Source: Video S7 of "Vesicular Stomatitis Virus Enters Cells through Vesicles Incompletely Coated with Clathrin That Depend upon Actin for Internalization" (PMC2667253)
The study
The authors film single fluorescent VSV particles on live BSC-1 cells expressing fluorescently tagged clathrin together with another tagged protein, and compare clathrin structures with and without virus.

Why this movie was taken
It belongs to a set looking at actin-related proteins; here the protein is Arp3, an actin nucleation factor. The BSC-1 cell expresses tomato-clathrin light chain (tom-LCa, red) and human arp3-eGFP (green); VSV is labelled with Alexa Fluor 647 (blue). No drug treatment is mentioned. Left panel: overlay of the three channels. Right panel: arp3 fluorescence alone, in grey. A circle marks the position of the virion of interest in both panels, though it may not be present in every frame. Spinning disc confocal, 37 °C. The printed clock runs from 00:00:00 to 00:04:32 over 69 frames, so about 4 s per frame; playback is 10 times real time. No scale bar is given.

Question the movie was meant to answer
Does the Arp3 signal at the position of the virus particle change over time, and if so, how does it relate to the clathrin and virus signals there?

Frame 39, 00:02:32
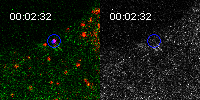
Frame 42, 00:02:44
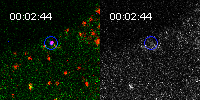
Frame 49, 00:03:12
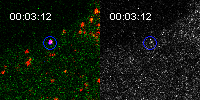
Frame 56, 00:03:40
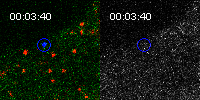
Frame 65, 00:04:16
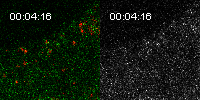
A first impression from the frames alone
Short Arp3 burst on the coated virion just before the clathrin coat is lost. Frames: after almost a minute of clathrin with only flickering Arp3, Arp3 over the virion rises from 3:12, is a compact focus at 3:20, peaks near 3:24 and is a cluster at 3:28. Clathrin and Arp3 are both gone by 3:36 while the virus stays visible, so focus loss is a poor explanation. Established: Arp2/3 nucleates branched actin, and late actin can assist loaded or bulky pits. Inference: the cell adds an actin-driven final step to finish uptake of a particle that the coat alone handles poorly. The order virus, clathrin, late Arp3, joint loss is the clearest answer to the movie's question.

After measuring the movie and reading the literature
Arp3 gathers before virus-carrying clathrin coat is lost
On both virus particles whose clathrin coats are lost in this movie, an actin-starting protein gathers for about 10 to 25 seconds just before the coat goes, as the source paper already reports and plots.

What cannot be tested here comes first. These movies contain no Arp2/3 inhibition and do not image scission, so the reader's cause, an actin-driven final step, is inference from timing. The observation itself holds.

Following the circled virus by its own signal, Arp3 stays at about 11.5 in frames 41-48, which is no more than bright virus-free clathrin spots show and may be bleed-through. It then climbs to 24, 34, 38 and 42 and is still 25 in frame 54. Clathrin falls from 165 in frame 53 to 62 and 24, while virus and neighbouring coats remain bright and the virus spot keeps its width, so the plane of focus did not shift. Arp3 outlasts the start of clathrin loss by about one frame. There is also a smaller early pulse, perhaps from the moving margin.

A second, uncircled virion repeats it: Arp3 rises to 46, 39 and 26 in frames 3-5, then drops to 4 as clathrin drops from 100 to 10 with the virus still visible. That makes 2 of 2 virions losing coats in this movie, one of them near the image border.

Noise is unlikely: 2 of 10,476 overlapping shifted paths match. Bleed-through cannot make the burst: 0 of 14 equally bright virus-free tracks reach it.

The control also cuts against a virus-only reading. Of 48 virus-free coats aligned to loss, one exceeds the virus by sustained signal and five by single-frame peak; the strongest is visible by eye. Late Arp3 is enriched on virus here, not exclusive.

In other movies, one circled virion each, cortactin bursts late but falls slightly before clathrin, actin rises gradually, and auxilin spikes during coat loss. With cytochalasin D one virion stays coated to the end.

All this is in the source paper. Its text states the Arp3 peak before uncoating and cites this video. Figure 5C plots this event and 5D averages 13 viral and 26 virus-free events. Figure 6 shows actin drugs blocking uptake of captured virus but not of ordinary pits, and Figure 8B draws the explanation. The group's next paper extends the late burst, using cortactin, to long versus short particles. Arp3 near scission, and Arp2/3 at stalled sites, are known for ordinary clathrin endocytosis. The finding is real and explained, and nothing of the main claim is new.

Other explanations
1. Noise, about 0.02: five consecutive raised frames, 2 of 10,476 placements, and a second virion. 2. Bleed-through of the burst, about 0.02: slope 0.09; clathrin of 140 gave only 11.5 in frames 41-48; 0 of 14 equally bright virus-free tracks (five-frame red >=120) reach the virus's five-frame mean of 32.8. It could explain the earlier low level. 3. Margin ruffle, about 0.03: an Arp3 band lies near the virus at about 2:12-2:48 and the ring is bright in frame 53 (46), but the ring is 28-33 in frames 49-52, and the second virion is away from the margin. It may explain frames 37-38. 4. Focus change, about 0.02: neighbours and virus width are steady; a small axial move of the vesicle alone is not excluded. 5. Generic late Arp3 on coats, partly true and compatible with the best explanation: 48 virus-free coats aligned to loss average 10-14 in their last frames and 1-3 after, part of which may be bleed-through. Sustained signal at or above the virus: 1 of 48 (four-frame) or 1 of 54 tracks (five-frame); single-frame peak >=42: 5 of 48. The strongest is visible by eye. So the burst is enriched on virus here, not unique to it.

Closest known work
PMC2667253 (opened; source, nearest): same event, same curve, same explanation; nothing of the main claim is left as new. PMC2947997 (passages opened): same group, large late cortactin bursts on VSV (300% of virus-free pits, n=21), 130% on the short DI-T particle; cortactin rather than Arp3. PMC3062526 (passages opened): Arp3 recruited around scission in ordinary clathrin endocytosis; no virus. PMC9217951 (passages opened): ARPC3 marks stalled clathrin sites, about 30% of events complete without detectable actin; no virus. Search abstracts only, not opened: PMC9576739, PMC6057269, PMC12282144, PMC4963122.

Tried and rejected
The first coat alignment picked up the printed clock as spots; redone with the clock masked and virus-positive tracks excluded. The circle finder failed on S9, so S9 is by eye. Bleaching: interior green declines slowly from 40 to 28.5 and cannot make a late rise. Panel agreement (r=1.0, one frame) shows the two panels are the same Arp3 data, not independent evidence. About 1% of grey pixels, clock included, are near saturation, so heights are relative. Other virions in S8 and S6 were not measured.

